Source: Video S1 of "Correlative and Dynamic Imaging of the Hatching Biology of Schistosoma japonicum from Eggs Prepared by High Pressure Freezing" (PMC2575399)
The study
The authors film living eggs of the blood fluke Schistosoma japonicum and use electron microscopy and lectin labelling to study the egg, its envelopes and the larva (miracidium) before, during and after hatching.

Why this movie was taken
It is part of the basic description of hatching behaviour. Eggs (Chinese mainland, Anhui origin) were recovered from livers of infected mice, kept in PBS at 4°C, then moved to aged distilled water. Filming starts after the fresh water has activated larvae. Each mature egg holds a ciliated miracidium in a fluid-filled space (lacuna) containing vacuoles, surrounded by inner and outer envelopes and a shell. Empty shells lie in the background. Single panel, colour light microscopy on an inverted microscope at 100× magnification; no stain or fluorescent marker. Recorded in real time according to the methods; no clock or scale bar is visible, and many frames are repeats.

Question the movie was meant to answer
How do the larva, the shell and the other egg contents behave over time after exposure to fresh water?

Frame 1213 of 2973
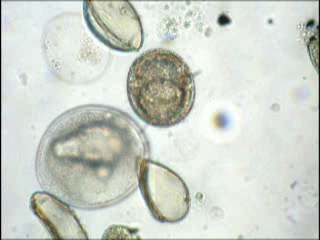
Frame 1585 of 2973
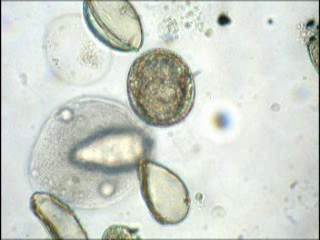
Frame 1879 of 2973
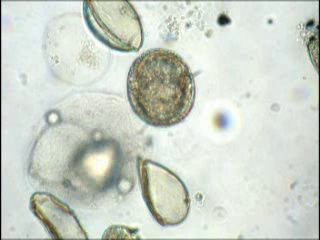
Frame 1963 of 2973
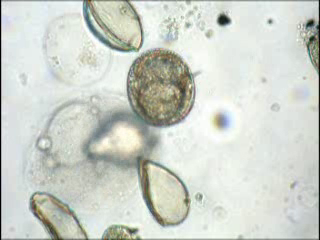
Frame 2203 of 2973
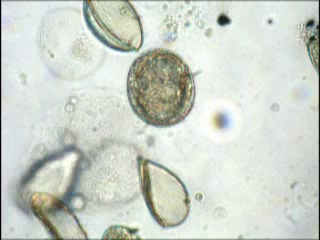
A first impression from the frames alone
The sac fades and its fluid becomes optically closer to water long before the larva leaves. At 757-1104 the sac is distinctly grey and sharply bounded. By 1528-1698 the margin is faint, and by 1867-2239 the interior is close to the surrounding water and the border is hard to trace, yet the larva remains confined. This suggests that dense contents were diluted or leaked, or that the membrane thinned or was digested, in a slow preparatory stage before escape. It begins during inflation and continues after growth has nearly stopped, so swelling alone may not explain it. Focus drift could contribute, but neighbouring shells stay fairly sharp.

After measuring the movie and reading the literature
Hatching sac turns pale while still holding larva
In the one filmed egg where it could be followed, the sac around a hatching blood-fluke larva slowly turned from grey and sharp-edged to almost invisible before the larva got out; swelling with water is enough to explain the paler fluid, while the edge faded more than swelling or simple blurring would give.

Two limits first. The fade is followed in one sac, and the only other filmed escape does not show it: in Video S4 the rim stays equally bright until about frame 400 and dims only in the last 40 or so frames before the larva breaks out. That film is phase contrast, so the comparison is imperfect; S2 and S3 end too early. And the tests that would show leakage or digestion (graded dextrans, inhibitors) cannot be run on these films.

When the shell splits, the larva of Schistosoma japonicum comes out still wrapped in its outer envelope, which balloons in fresh water. In this sac the first reader was right that the balloon fades long before the larva leaves. After correcting each frame to empty background, the fluid's optical density falls from 0.33 at frames 800-899 to 0.17 at 1500 and 0.10 at 2200, and the steepest slope at the sac's edge falls tenfold, from 0.167 to 0.016, against noise near 0.008. The unhatched egg and empty shells keep their sharpness to within about 7%.

The suggested cause is only partly supported. A sac that takes in water and keeps its contents should pale as the inverse square of its radius. Over frames 800-1350 the measured exponent is -2.6 or -1.9, depending on how the radius is defined. Swelling is therefore enough to explain the fluid's paling, and the reader's suspicion that it is not cannot be upheld. Growth had slowed but not stopped. Late radii are unreliable by either method.

The edge fades more than dilution predicts by the fixed-threshold radius, though not by the larger one. Simple defocus is a poor explanation: blurring early frames until the edge is as wide as later removes about a fifth of its depth, whereas 74% is lost by 1700-1849, and depth nearly halves by 1250 with no widening. Real defocus is not Gaussian, so some contribution remains possible. A stretched, thinning envelope is the simplest inference, since the paper's micrographs show it thick before activation and thin with unravelling fibrils after rupture. Digestion and permeability are untested.

The source paper already supplies the parts: water influx, envelope thinning and unravelling, degraded rosettes, and a pale sac still holding its larva. It does not describe or plot the fade. What is left as new is a time course, from one sac, of an expected process; my searches found no closer account, but the older hatching literature was not opened.

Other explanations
1. Leak or permeabilisation before escape (about 10% as main cause). Tests needed: graded dextrans, refractive-index imaging; neither can be run here. For: interior loss beyond R^-2 by one radius method. Against: none by the other; OD just outside stays at -0.001 to 0.004 in the upper left. West-sector outside OD does rise to about 0.02 from 2010, and the north sector to 0.02-0.04 from 2210, which could be sac spreading or late particle loss.

2. Enzymatic or hydration-driven breakdown of rosettes and envelope (about 20%, can act together with dilution). Test needed: inhibitors or timed EM; not possible here. For: degraded rosettes, unravelled fibrils. Against: nothing time-resolved.

3. Focus (about 3% for the interior; about 15% as a main cause of the rim loss). The widest level of a growing sphere rises above its neighbours' plane, and the edge does widen after 1400 (1.5 to 3-5 px). Simulated Gaussian blur of that width removes only about a fifth of the depth, against 74% seen. Real brightfield defocus is not Gaussian, so it is not fully excluded.

4. Exposure or compression (under 3%): a step near 1196 exists and is largely normalised for the interior; it may add a little to the rim loss.

5. Fading as a necessary stage before escape (about 5%). Against: 1 of 1 other escape lacks it.

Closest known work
PMC2575399 (source, opened) is the nearest: same event, with swelling, water influx, envelope thinning, unravelling and rosette degradation, and a picture of the pale end state. Left as new: only the time course of fading in one sac, and that it begins early in inflation. It stresses growing viscosity, not dilution.

PMC4723143 (S. mansoni miracidium proteome, passages opened): notes, citing Mathieson and Wilson 2010, that defence proteins are enriched in hatch fluid; no sac imaging.

Other hits were read only as titles and abstract openings; none describes sac clearing. Older hatching papers cited by the source (its refs 13, 14, 19) were not opened.

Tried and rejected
- First radial fits from a fixed centre: larva and field edge contaminated them; the north sector saturated at 89.5 px and several west gradients were undefined.
- Interior loss steeper than swelling (slope -2.6): not robust; -1.9 with a relative-threshold radius. I no longer claim it.
- Relative-threshold radius as a better late radius: it jumps between 63 and 106 px after 1925, so rejected there too.
- Larva brightness as an index of fluid density: the core rises (-0.414 to -0.592 OD) but relative to the interior does not (0.74 to 0.69), so no support.
- Larva motion as a viscosity test: centroid step rises from 1.6 to 4.2 px/frame by 1550-1700, then 1.5-2.8; vacuoles and growing space confound it.
- S3 as a replicate: larva and shell occupy the sampled sac.

